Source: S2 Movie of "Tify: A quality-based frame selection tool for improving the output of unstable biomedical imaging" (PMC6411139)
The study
The authors describe Tify, software that gives each frame of a video a quality score, calculated from image statistics and a sample of human scores. It was tested on fluorescence intravital recordings of the beating heart in anaesthetised, ventilated C57BL/6 mice, with the heart held by a 3D-printed stabiliser. That this clip is one of those recordings is inferred; the caption does not name the tissue.

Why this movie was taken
It illustrates "frame windowing", in which the recording is cut into consecutive windows of n frames and only the highest-scoring frame of each is kept. Four labelled panels come from one recording: top left, original input (no frame windowing); top right, window 2; bottom left, window 4; bottom right, window 10. Panels are time-stretched to stay synchronised in real time. Greyscale spinning-disk confocal, 30 ms exposure. In the test recordings neutrophils were labelled with PE-anti-Gr-1; vascular contrast agent may also have been given. No clock or scale bar.

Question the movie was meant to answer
How do image steadiness, sharpness and continuity over time compare between the original and the three window sizes?

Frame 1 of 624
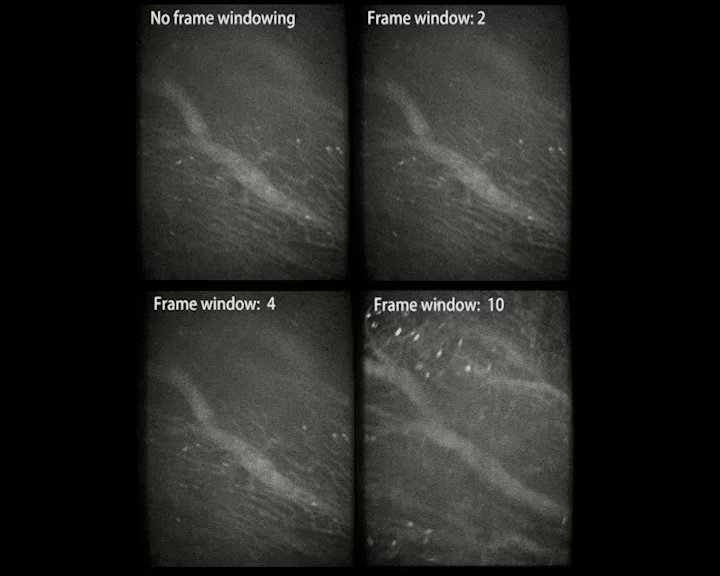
The tissue is probably the outer wall of a beating mouse ventricle, where a wide coronary vessel, likely a vein, runs above sheets of heart muscle. Its lumen glows evenly, as expected if a vascular tracer fills the plasma. The fine parallel streaks beside it are probably capillaries, which in myocardium run alongside the muscle fibres and supply them. The small bright bodies fit neutrophils carrying PE-anti-Gr-1, although this antibody also binds some monocytes; one frame cannot show whether they are adherent or flowing.

Each contraction shortens and twists the wall, and each ventilator breath shifts the whole heart, so tissue moves sideways and through the focal plane. A resting mouse heart beats every 100–170 ms, and ketamine with medetomidine can slow it to about 250 ms (PMC3605306), so one beat probably spans three to eight exposures of 30 ms. A window of 10 therefore covers one to three beats, while a window of 2 covers only part of one. The movie tests how much steadiness such selection gains, and how much continuity it costs.

At this moment the original, window 2 and window 4 show the wall in the same pose. Window 10 shows the vessel displaced, a second vessel and many more labelled cells, so its chosen frame probably caught another cardiac or respiratory phase, at a different position or depth.

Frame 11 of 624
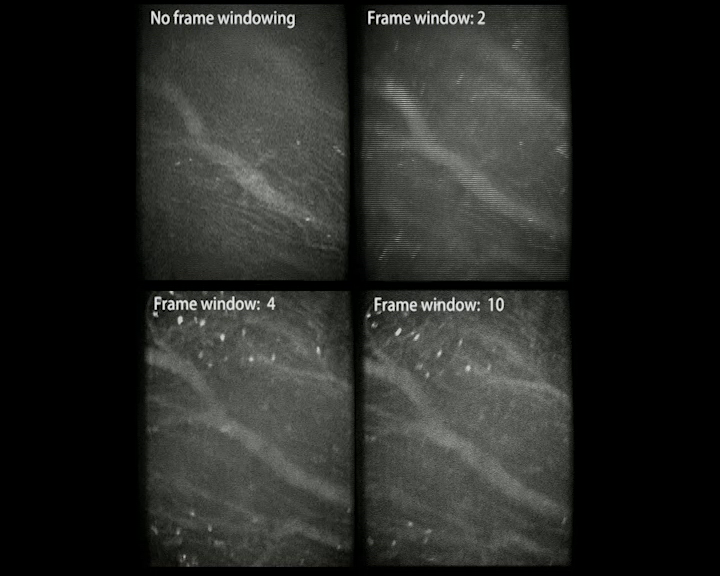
The heart wall has probably gone through one contraction and relaxation, moving in depth as well as sideways. In the original, the capillary-rich view gives way to a slightly shifted view with a branch joining the wide vessel. The field then goes almost blank for one exposure. Next comes a smeared view with the branch and a second vessel beyond it, and then the wall returns almost to its starting pose. The blank exposure suggests that the imaged layer left the thin focal plane altogether. A beat fits this brief, four-exposure excursion better than a slower ventilator breath, though there is no clock. Late in the excursion the labelled cells smear into roughly parallel streaks, which points to the whole wall moving during the exposure rather than to cells flowing.

Window 2 still holds that smeared phase. Window 4 has switched to a sharper view of the displaced pose, close to the one window 10 still holds, which supports the earlier guess that window 10 caught another phase. The probable neutrophils form the same cluster in both panels, shifted together with the vessels. The shift shows that these are separate exposures, so the cells are probably held in place rather than carried by blood, at least over this short interval.

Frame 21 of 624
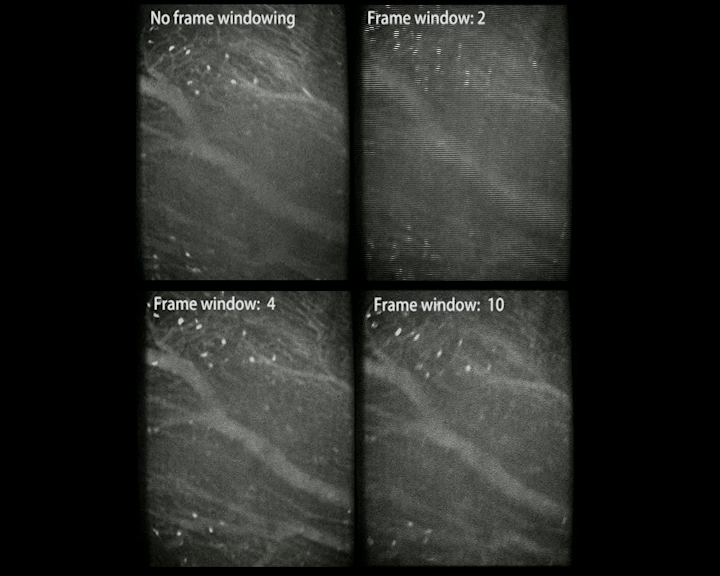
The heart wall keeps cycling between its two poses, which strengthens the reading of these as beats. In the original it moves from the capillary-rich pose to the neutrophil-rich one, back, and out again. The return is not exact: on the way back the wide vessel blurs and most cells and capillaries drop out of focus, so the wall probably also moves in depth, perhaps with breathing added. Now the fine vessel network beside the neutrophils is sharp while the far part of the vessel is faint, suggesting a tilted wall.

Window 4 has taken a new exposure yet kept the pose, probably a quieter phase such as diastole. Most of its labelled cells keep their arrangement, supporting retention. One cell near the second vessel is gone and a bright one appears in the wide vessel; flow or a focal shift could explain both. Window 2's striped, repeated cells are interleaved exposures, not cell movement. Window 10 is unchanged, so it hides these cycles.

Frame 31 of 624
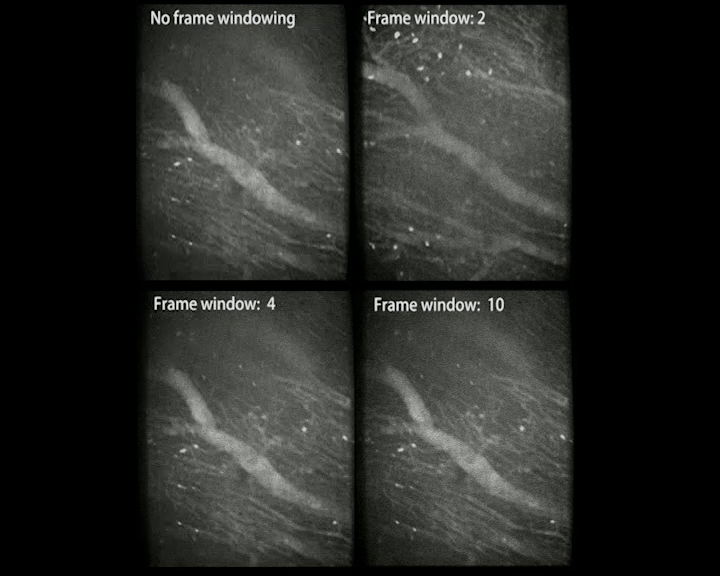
The heart wall has swung from its neutrophil-rich pose back to the capillary-rich one, moving both sideways and in depth. In the original, the neutrophil-rich pose gives way to a moment when only a faint ghost of the vessel remains, then the capillaries come into sharp focus. The wide vessel ends up displaced by nearly its own width, but the shift alone cannot explain why the neutrophil cluster vanishes and the vessel's upper end fades out, so the wall probably also rises or tilts through the thin confocal plane. The remaining bright cells are probably a different set, caught at another depth; nothing suggests that the cluster left through the blood.

Window 10 and window 4 now show the capillary-rich pose too, while window 2 keeps a sharp neutrophil-rich view. Both poses can therefore win selection, so I cannot assign the neutrophil-rich pose to diastole, as I suggested earlier. Longer windows remove the blurred transit but can still jump between depths. The near-identical cells in three panels may come from one exposure, so they add no test of adhesion.

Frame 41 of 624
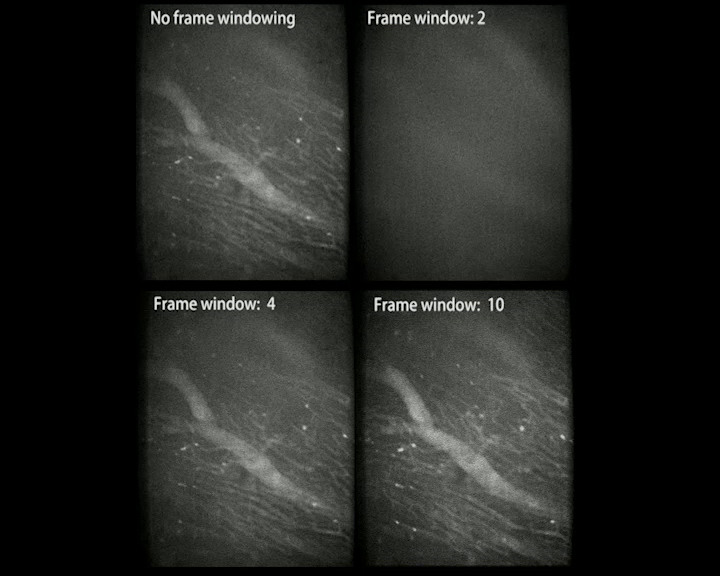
The heart wall completes another excursion through the thin confocal plane and back. In the original, the capillary-rich pose gives way to the neutrophil-rich one, then nearly all structure disappears, a faint vessel ghost returns, and the capillaries come back. The neutrophil-rich, ghost, capillary order also occurred last time, and the near-blank phase occurred in the first excursion, so a repeating beat remains the best reading. Loss of the whole field, followed by recovery in almost the same place, fits axial wall motion rather than bleaching or tracer loss.

The return is again inexact: both the capillary mesh and the wide vessel are somewhat dimmer, probably because the focus lies at a slightly different depth. Several labelled cells keep their places beside the vessel compared with the older exposure held in window 10, now a fair sign of short-term retention. A bright cell over the vessel's far end lies where one lay at the start and again near frame 11, so it has probably been held there and drops out of view when the focus shifts.

Window 2 still shows the empty phase, so its pair probably contained no focused exposure. Window 4 bridges the gap, refreshing to the returned pose.

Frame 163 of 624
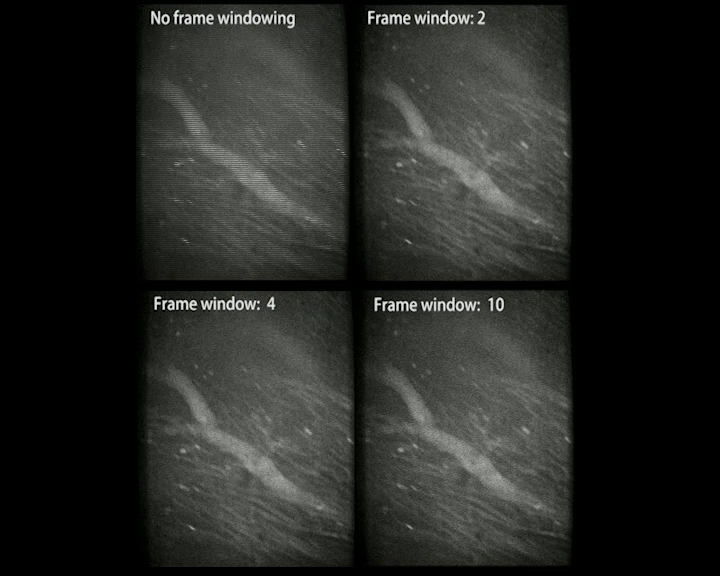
The heart wall has gone through about a dozen more cycles without visible change in its organisation. Back in the capillary-rich pose, the wide vessel has a similar calibre and evenly filled lumen, with no obvious tracer leakage. Several probable neutrophils beside it keep the arrangement seen earlier in window 10, and the cell over the vessel's far end is also still there. Persistence through so many contractions strengthens the case for retention, probably adhesion to vessel walls or a position in tissue. Not every cell stays: bright, somewhat elongated bodies appear at the vessel's upper end near frames 43 and 106 and are gone soon after, so some labelled cells were probably passing with the blood.

The motion involves more than two levels: in one phase, cells near opposite ends of the field sharpen while the central vessel is only a ghost, as expected if a curved or tilted wall crosses a flat confocal plane.

Windows 2, 4 and 10 now agree, probably on one exposure. Its cells are stretched in parallel, so the wall was still moving; even window 10 has jumped between poses.

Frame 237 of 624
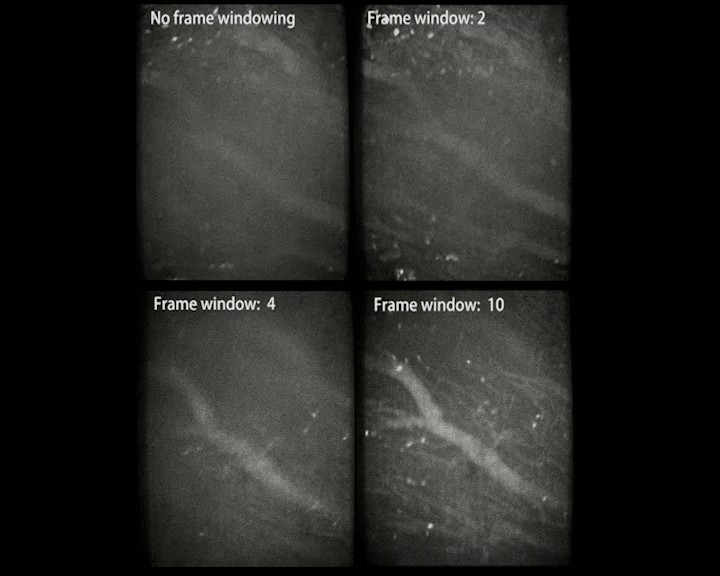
Blood cells are probably passing through the wide vessel while most labelled cells around it stay put. Window 10's successive exposures hold almost the same pose, so they make a fair comparison. In one, a bright streak lies along the vessel's upper lumen; in the next it is gone; now a compact bright cell sits near there. The neighbouring cells remain round and in place, so wall motion cannot easily explain the streak: a labelled cell probably travelled along the vessel during that exposure. The compact cell could be slower, briefly attached or newly in focus, and need not be the same cell.

The wall still cycles through blank, ghosted and sharp phases. Window 2 recovers the same cell cluster at the field's edge after a full cycle, further support for retention. Vessel calibre and filling look unchanged.

Window 10 is steadiest here, while windows 2 and 4 still show poorly focused phases. Its sparse sampling, however, cannot follow a flowing cell continuously.

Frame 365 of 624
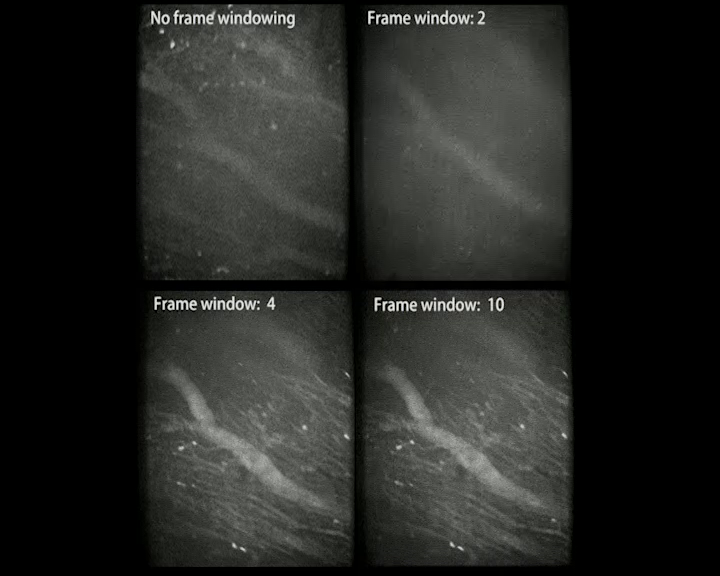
Labelled cells probably roll or drift slowly along the wall of the wide vessel while their neighbours stay put. In the branched view, a compact bright cell moves step by step along the vessel's margin toward the branch point between about frames 256 and 293, covering nearly two vessel widths in 15 exposures. It is probably the compact cell seen earlier in the upper lumen. A second cell follows the same route from about frame 293 to 343. Cells beside the vessel and downstream of the branch hold still throughout, so wall motion cannot explain the steps. The streak seen earlier spanned about a vessel width in one exposure, roughly ten times faster, as expected for free flow in mid-stream. Travel toward the confluence supports the vessel being a vein, where leukocytes typically roll.

A pair of cells near the field's margin streaks in parallel while the wall moves and is compact again when it slows, as briefly held cells would. The vessel keeps its calibre and even filling, with no visible leakage. The poses recur about every four exposures but match best about every sixteen, so breathing probably modulates the heartbeat. Windows 4 and 10 show one sharp exposure, while the original and window 2 show defocused phases.

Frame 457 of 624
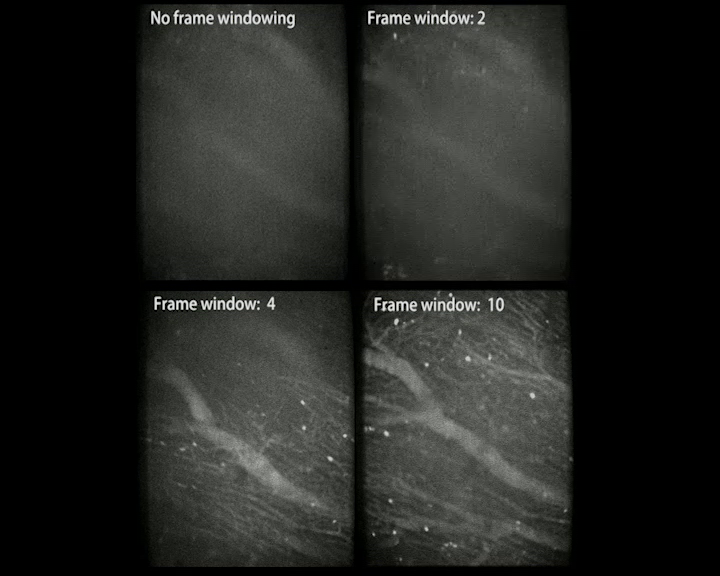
Most labelled cells near the wide vessel stay held, while a few travel through the fine vessels in steps. One bright cell crosses the capillary mesh beyond the branch point, covering about two to three vessel widths by about frame 428. It then stops, and sits almost still for the last ten or so exposures up to now. A cell lying close to its path, the pair beside the branch point and a cell at the far edge all keep their places through these beats, so the wall did not carry it. A neutrophil squeezing through a capillary and then lodging would move this way; crawling within the vessel is also possible. A second bright cell creeps toward the far edge, a new cell settles below the side branch, and a pair near the field's margin has left. Retention and turnover therefore coexist within one field.

The vessels keep their calibre and filling, with no visible leakage. Window 10 has switched to the neutrophil-rich pose and shows the branch, second vessel and capillary network sharply. The original still crosses both poses and blank phases, and window 2 is also poorly focused now. Window 10's change of pose exposes a different set of cells, so cell loss cannot be judged across that jump.

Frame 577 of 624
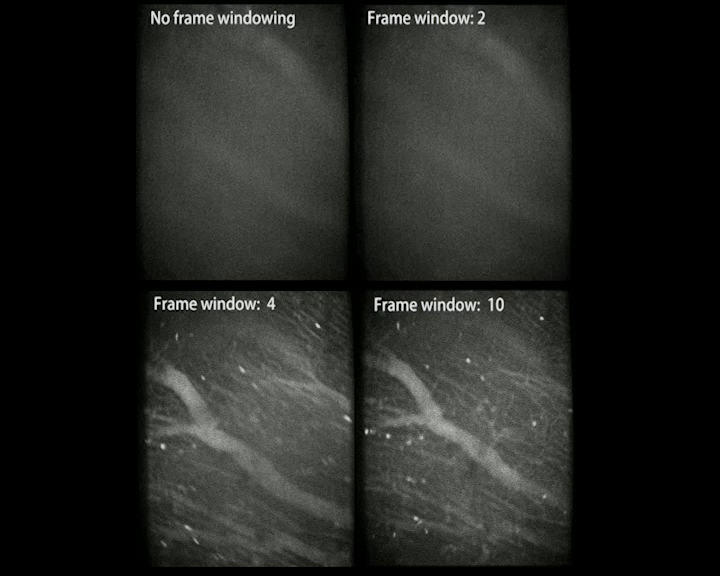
The bright cell that had paused in the capillary mesh has moved on and left the field. It held its place until about frame 481, then slid over about ten beats to the far edge, where it is last seen near frame 573. The cell closest to its path never moved, so the wall did not carry it; the neutrophil was probably lodged in a capillary for about twenty exposures or more and then freed.

The heart wall probably travels a looping path through a continuous range of depths. Window 10 now shows an intermediate position, with the vessel's branch, the fine side network and capillaries sharp together, so my "two poses" are better read as parts of one continuous motion. Labelled cells stretch along the muscle streaks in window 4 but crosswise in an exposure shortly before, so the wall moves in different directions at different phases, as shortening, twist and breathing combined would produce.

The probable neutrophil below the side branch, the one downstream of the branch point and several near the vessel's upper end keep their places, supporting retention through many beats. Vessel calibre and filling look stable, without visible leakage.

The original and window 2 are blank while the wall is out of focus; windows 4 and 10 bridge that phase, window 10 with rounder cells.

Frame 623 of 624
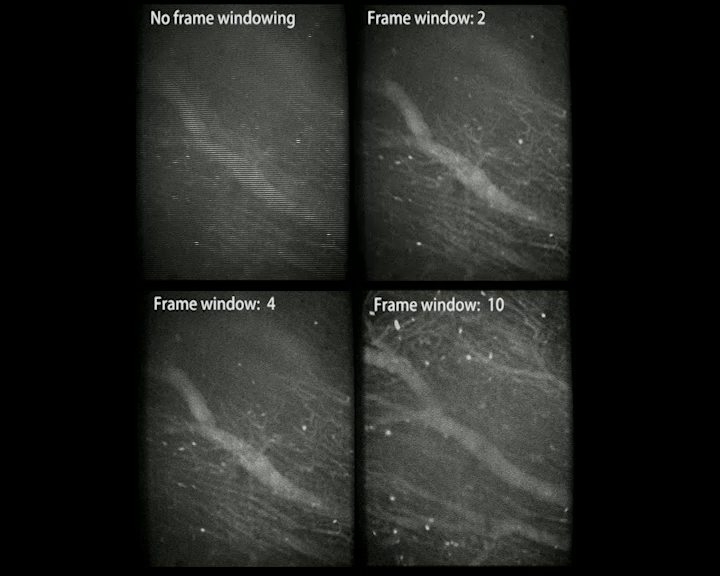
The heart wall completes several more loops through the focal plane as the recording ends. In the original, a blank phase gives way to the capillary-rich view. About two beats later a fast transit smears labelled cells across the muscle streaks. Neutrophil-rich, intermediate and dim views then alternate, and the capillary-rich view is now just returning after another defocused phase.

The probable neutrophils keep their layout through these loops. In window 2 the group beside the vessel and the cell in the fine network return with the capillary-rich view. In window 10 several cells keep the places they had before, including the one beyond the branch point while that depth was still in focus. Most are probably adherent or lodged in capillaries, although a few others did move. The vessel still looks filled, without visible leakage. Its main trunk is about as wide in the capillary-rich view as in the branched one, so the unbranched look is probably a depth effect, with no sign of compression.

Windows 2 and 4 show one sharp exposure, while window 10 holds an older pose. Longer windows reject blur and blanks but miss the wall's path and brief cell transits.

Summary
The tissue is probably the wall of a beating mouse heart, with a tracer-filled coronary vessel, likely a vein, above capillaries and muscle. Contraction, probably with ventilation added, carries the wall sideways and through the thin focal plane. Capillary-rich, branched, neutrophil-rich and blank views are parts of one looping movement. The first excursion, including a blank exposure, is complete by frame 11, and cycling continues to frame 623. One original exposure lasts 2.5 movie frames, so the clip holds about 250, and the pose recurs about every four. If these are continuous 30 ms exposures, the clip lasts roughly 7.5 s and one excursion about 120 ms, a plausible mouse heartbeat.

The vessel stays filled, without visible leakage. Many probable neutrophils keep their places through many cycles, such as the pair beside the branch point and a cell beside the second vessel. Others move. A streak in the lumen before frame 237 was probably a free-flowing cell, two cells moved slowly along the vessel's margin between about frames 256 and 343, and one crossed the capillary mesh with a long pause (about frames 343 to 573). Retention for seconds fits adhesion or capillary lodging but does not prove either; similar studies call a cell adherent only after 30 s without moving (PMC6803816).

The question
The movie answers this in large part. The original is the most continuous but the least steady, with blur, changes of pose and roughly a fifth of its frames nearly blank. Window 2 helps moderately: near-blank frames fall to about 7%, but it still shows a defocused wall at frame 457. Window 4 removes the blank phases and spans about one beat, yet still alternates between vessel positions and dimmer views. Window 10 is the most consistently sharp and holds each pose longest, yet it jumps between poses (frames 1, 31, 163, 457), retains motion-stretched cells at frame 163 and samples moving cells too sparsely to follow them. Most of the gain in contrast is reached by window 4. Larger windows therefore favour sharpness over continuity, and none fixes the cardiac phase. These comparisons use image contrast, without Tify's scores or a clock.

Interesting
1. Two labelled cells move along the margin of the wide vessel toward its branch point at roughly a tenth of a vessel width per exposure, about ten times slower than the streaking cell. Neutrophils rolling on a vein wall would do this, as would slow flow near the wall. Confidence in the movement is high; in rolling, moderate. Faster gated imaging with tracked red cells, with and without selectin blockade, would test it.

2. The pose matches best after about sixteen exposures in the original itself, so window 4's repeat of roughly 40 movie frames is not created by its sampling. On the timing above this is about 0.48 s, near the ventilator rate of 130 per minute reported for this preparation (PMC6803816), with four beats per breath. Confidence in the repeat is high; in ventilation as its cause, moderate. Recording ECG and airway pressure, then briefly pausing ventilation, would settle it.

3. One cell crosses the capillary mesh, stops for about twenty exposures and then leaves, while a cell close to its path never moves. It may have been trapped in a narrow capillary and then freed by pressure, or it may have been crawling. The neutrophil group near the wide vessel's upper end also becomes sparser, so such release may be common, though depth differs slightly. Confidence in the stop is high; in its cause, low. Gated z-stacks with an endothelial marker would distinguish these.

